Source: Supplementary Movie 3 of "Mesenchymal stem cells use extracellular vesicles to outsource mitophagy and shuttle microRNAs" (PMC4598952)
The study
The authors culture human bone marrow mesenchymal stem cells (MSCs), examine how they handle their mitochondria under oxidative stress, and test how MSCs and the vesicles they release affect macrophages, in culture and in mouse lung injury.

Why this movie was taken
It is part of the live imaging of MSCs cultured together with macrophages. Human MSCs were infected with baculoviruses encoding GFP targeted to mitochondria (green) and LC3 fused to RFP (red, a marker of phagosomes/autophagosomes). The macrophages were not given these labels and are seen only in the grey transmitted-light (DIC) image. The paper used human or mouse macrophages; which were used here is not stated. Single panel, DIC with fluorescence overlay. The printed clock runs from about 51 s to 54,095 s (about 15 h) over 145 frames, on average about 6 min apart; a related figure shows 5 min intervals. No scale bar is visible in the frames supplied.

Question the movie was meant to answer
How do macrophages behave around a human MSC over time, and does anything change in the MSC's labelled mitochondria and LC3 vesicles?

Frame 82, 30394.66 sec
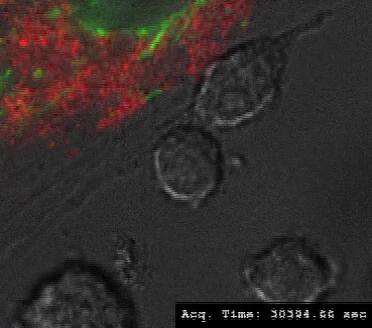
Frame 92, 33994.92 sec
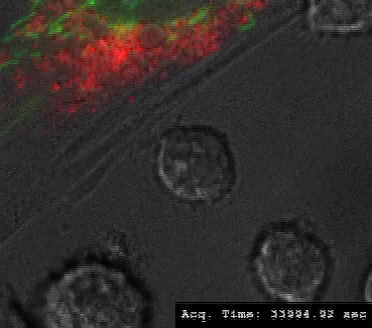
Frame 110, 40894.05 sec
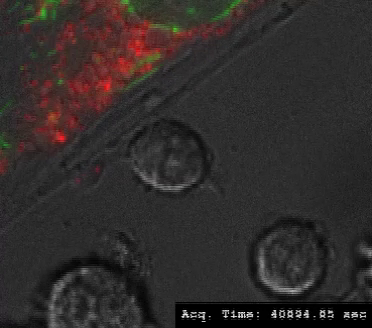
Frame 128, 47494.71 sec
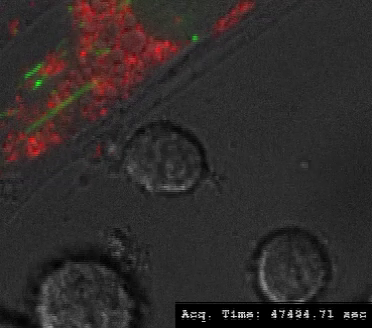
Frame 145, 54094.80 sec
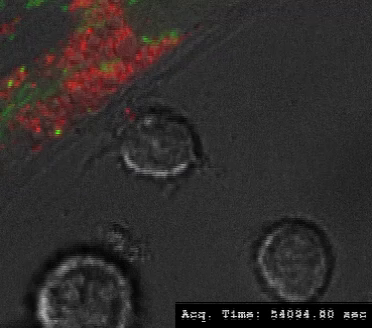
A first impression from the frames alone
LC3-positive lobe beyond the MSC's organelle boundary moves toward the contacting macrophage, with no evident mitochondrial label. Seen: while other LC3 vesicles mostly stop at the DIC lines, a few puncta lie outside them from about frame 95. Around frames 112-120 they sit in a rounded, outlined lobe. From about frame 124 to the end they move along the edge to the macrophage's rim, farther than the macrophage moves. Around frames 136-140 a small dark unlabelled body lies near the lobe's earlier position. Inference: this could be LC3 cargo in a pinching bleb or large vesicle, a narrow MSC protrusion under the macrophage, or material being pulled by the macrophage. LC3 without mitochondria would differ from simple mitochondrial donation, but mitochondrial GFP could be quenched in acid. Release and uptake are not shown.

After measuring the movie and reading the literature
Macrophage draws off vesicle-filled lobe of stem cell
In one event, a small lobe on the edge of a human stem cell, holding a few red-labelled vesicles but no visible green mitochondria, breaks up after a macrophage reaches it, and its red spots travel to the macrophage's rim; the source paper already shows this event with arrows.

What cannot be settled comes first. Without a membrane dye, optical sections or an acid-tolerant mitochondrial marker, these files cannot show that the lobe left the MSC, that the macrophage pulled it, or that it held no mitochondria. This is one event in one movie; none of the four other movies opened can test it.

The lobe is real. It appears at frames 91-94 as a bulge of the outermost MSC edge line, stays continuous with that line at frames 102-110, and holds two red LC3 puncta. It is more compact by frames 113-120. A pointed macrophage process comes to it at about frames 121-127. The red then advances, with stalls and reversals, to the macrophage's upper-left rim: 64 px from frame 118 to 145 over 2.8 h, while the macrophage centroid moves 14 px and stage drift is 10-15 px. A dark unlabelled body stays near the old site. No red is found in the macrophage's central region in 6 of 6 last frames.

Green near the punctum never exceeds 10 grey levels, while MSC mitochondria reach 75-175. So there is no evident mitochondrial label. Selective cargo does not follow: 11-66% of red patches in the MSC body fail the same test, depending on radius and frame, and acid could quench GFP.

The best explanation is that the macrophage contacted and partly tore a bulge of living MSC margin. The chief rival is MSC transport in a thin process beside or under the macrophage. Evidence is mixed: one MSC patch tracked +45 px in x, another went the other way, and the neighbouring red strip flowed -2 to -10 px along the edge, against +62 px for the punctum, by an unvalidated method. Movie 1 has edge LC3 clusters without macrophages.

The paper already reports this. Text and legend describe nibbling and stripping of blebs rich in RFP-labelled vesicles, and Fig. 2e-h arrows these puncta in the lobe and then on the rim. What remains is a caution: the legend says mitochondria-laden phagosomes were taken up, yet the arrowed vesicles show no green and stop at the rim, and the sequence takes hours. The fibroblast control shows mitochondrial label only. Contact-dependent sampling of living cells by macrophages is reported elsewhere, as is uptake of MSC migrasomes.

The finding is a correct sighting of the authors' own illustrated event.

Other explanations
1) The puncta stay in a thin MSC sheet or process beside or under the macrophage, carried by MSC transport or edge remodelling (about 28%). For: one MSC red patch tracks about +45 px in x (scores 0.64-0.84); Movie 1 edge LC3 clusters are found at different positions without macrophages. Against: the other patch moves -23,+36 px, strip flow is -2 to -10 px, and the body left behind suggests a break. 2) A retraction-fibre or migrasome-like remnant collected later (about 10%). For: it forms as the edge lines reorganise at frames 84-94. Against: several um wide, no string of similar bodies, no fibre resolved. 3) Drift, focus or splicing artefact (about 2%). Against: no duplicate frames, drift far below the movement. On the missing green: selective LC3-only cargo, chance with few vesicles, fading or departing green (strong pixels about 4,700 to about 100; partly the cell leaving view) and acid quenching cannot be told apart.

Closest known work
PMC4598952 (opened): the source; same event, arrowed; it differs only in calling the cargo mitochondria-laden and the outcome uptake. Nothing is left as a new phenomenon. PMC13253326 (opened in part): macrophages sample living cells by contact-dependent, trogocytosis-like stretching of the target cell, forming vesicles with cytoplasm; same kind of behaviour, donors B16 and MEF, no LC3 cargo in the passages read. PMC8850298 (opened in part): trogocytosis review, general precedent. PMC10401184 (opened in part): bone-marrow MSC migrasomes taken up by macrophages; related large vesicles, not shown here. PMC12039400 (search abstract only): LC3-positive autophagosome-like vesicles from B cells.

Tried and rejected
Drift, focus and duplicate frames as the cause: rejected, though debris correlation in x was noisy. Automated macrophage-punctum gap: the mask sometimes spills onto MSC edge lines, so its zero gaps are not used as contact evidence. Missing green as proof of no mitochondria: rejected. Red outside the organelle region as unique: rejected, since scattered LC3 puncta lie away from the main red mass in early frames (there the mask splits the cell). Optical flow of the MSC strip: kept only as weak support, because summed flow may underestimate fast vesicles. Template tracks of MSC patches disagree with each other and are reported as such.

